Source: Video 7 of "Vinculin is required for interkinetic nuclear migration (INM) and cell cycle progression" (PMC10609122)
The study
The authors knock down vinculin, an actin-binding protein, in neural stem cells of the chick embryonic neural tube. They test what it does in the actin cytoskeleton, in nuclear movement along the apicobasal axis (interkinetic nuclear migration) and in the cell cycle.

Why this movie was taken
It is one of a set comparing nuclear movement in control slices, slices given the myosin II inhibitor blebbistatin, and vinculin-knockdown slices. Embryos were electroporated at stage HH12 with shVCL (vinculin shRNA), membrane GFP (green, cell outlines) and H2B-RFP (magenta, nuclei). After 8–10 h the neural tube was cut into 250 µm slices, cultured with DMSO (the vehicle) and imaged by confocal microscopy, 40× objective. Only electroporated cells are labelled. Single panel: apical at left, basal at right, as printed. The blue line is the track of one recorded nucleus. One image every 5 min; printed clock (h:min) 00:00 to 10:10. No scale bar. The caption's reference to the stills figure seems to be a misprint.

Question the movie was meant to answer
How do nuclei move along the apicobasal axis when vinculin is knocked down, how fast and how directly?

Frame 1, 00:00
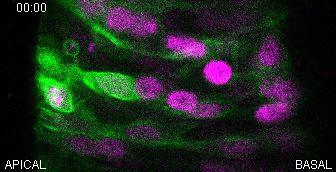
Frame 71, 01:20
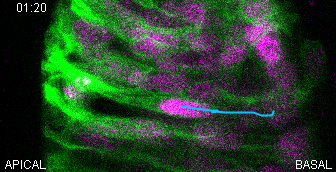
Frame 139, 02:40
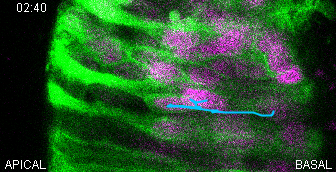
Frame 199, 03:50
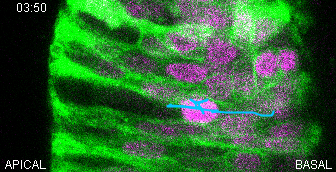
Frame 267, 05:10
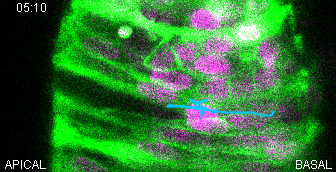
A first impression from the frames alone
Two apical runs separated by about six hours of shuttling, with only the second leading to mitosis. Seen: the nucleus crosses about 40% of the wall apically by about 01:35, falls back, shuttles until 07:50, then crosses to the lumen and condenses. Established: apical movement is usually tied to G2, with more random movement before it. Inference: the first run may be a passive or aborted excursion before G2. Alternatively, transport starts but is not held when actin coupling at junctions is weakened, a ratchet or retention defect rather than a motor defect. The reversal rather than slow speed is the informative feature.

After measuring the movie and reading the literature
Knockdown nucleus advances, stalls mid-wall, then divides
In a chick neural tube with vinculin reduced, one tracked nucleus moved about two fifths of the way towards the inner surface, slipped part of the way back, hovered mid-wall for about six hours, and then ran to the inner surface, where it condensed for division; the paper already plots this track, and at least one of its 18 control nuclei also reversed a long way.

What cannot be settled comes first: the movie has no cell-cycle marker, no rescue, and one tracked nucleus (1 of 1), so the cause of its reversal is untested.

What is seen holds up. The nucleus starts near the basal side, at 0.90 of the wall, and reaches 0.50 at 01:30. It retreats to 0.63 by 02:00, stays between 0.57 and 0.71 from 03:00 to 07:50, then runs to 0.10 by 09:30 and condenses at the lumen. Two corrections to the first reader: the fallback is partial, a third of the gain by 02:00 and about half late in the stall; and the six hours are mainly a stall with small jitter.

The early part needed an artefact check. Its two steps fall on the two largest whole-scene changes, as changes of optical plane would give, and a dimmer nucleus touches the tracked one. Video 4, presented as the basalward knockdown example, turned out to be the same slice, started 2 h 45 min earlier (correlation 0.96). At V7 01:15 the match drops. In Video 4's plane the same stretched nucleus also draws apically, judged by eye, so a swap is unlikely. The reversal is stepwise with both nuclei visible. Apical drift, about 4% of the wall, is too small. The second run shows no plane jump, but Video 4 ends too early to test it.

Meaning: early steps and the fast part of the final run share a speed near 1 µm/min. This fits force without holding, as the reader proposed. It also fits displacement in interphase before the usual premitotic run, the two-mode pattern known from normal zebrafish retina (Norden 2009). I favour the second for this nucleus, at about 65%. Against it stand the speed, and the rounded shape during the stall, which squeezing does not obviously explain.

The source paper contains the finding. Fig. 5C shows this track, 5I plots 18 knockdown nuclei, 5F draws a zigzag, and Fig. 6 measures lost directionality. In Fig. 5G at least 1 of 18 control tracks reverses by about 25 µm before reaching the lumen, more than the 10 µm here, so reversal alone is not specific to knockdown. In the review history a reviewer noted zigzag paths that straighten later, and the authors answered with low actin tension and a microtubule ratchet, close to the reader's inference. Fig. 4 and Fig. 7 were not opened. Practical note: Videos 4 and 7 share one slice, so they are not independent examples.

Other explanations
1. Aborted active G2 transport, not held because apical actin tension is low (reader's ratchet; near the authors' reply in review): about 20%. For: early speed equals the final run; the paper reports a G2 delay, with 65% against nearly 100% of mitoses EdU-positive after 4 h; up to half the gain was lost. Against: one slip, then hours of stall rather than repeated runs and slips; no G2 marker.
2. Nucleus swap at the plane changes: about 10%. For: both early steps coincide with the largest scene changes and a dim neighbour touches the nucleus. Against: V4, in a different plane from 01:15, shows the same advance; intermediate positions are visible; the 01:35-02:00 retreat shows both nuclei. The V4 check is by eye.
3. Tissue drift: about 5% as the main cause. The apical edge moves about 10 pixels (4% of the wall), too little for the run or quick retreat, and it is subtracted.

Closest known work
PMC10609122 (source, opened): the same nucleus and track; nothing is left as new except that the size of this one reversal is measured here.
PMC2791877 (Norden 2009, opened, passages; nearest other paper): zebrafish retina, stochastic motion for about 90% of the cycle with brief persistent apical runs before mitosis. Same two-mode pattern; different tissue, no vinculin knockdown.
PMC4309187 (review, opened, passages): passive basalward displacement by apically moving neighbours.
PMC7538155 (listing only): diffusive, crowding-linked movement in zebrafish retina.
PMC4999518 (listing only): NDE1 knockdown arrests progenitors during apical migration and at G2/M in rat.

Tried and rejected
Nucleus swap at 00:25 and 01:15: suspected from scene correlation, largely rejected with Video 4. Drift: measured, too small. Swap at 07:55-08:05: rejected in this movie, not checkable in V4. H2B-RFP total intensity as a G2 clock: not used, as signal and saturation rise with time. Drawn-line tip: overlaps itself in the knot, so the nucleus was segmented. First V4 script printed nothing, rerun as a check. Automatic basal edge: unreliable early, fixed value used. Absolute scale: the Fig. 5 scale bar looks nearly twofold off the Methods pixel size by a rough reading, so wall fractions are primary. No other nuclei were tracked statistically.

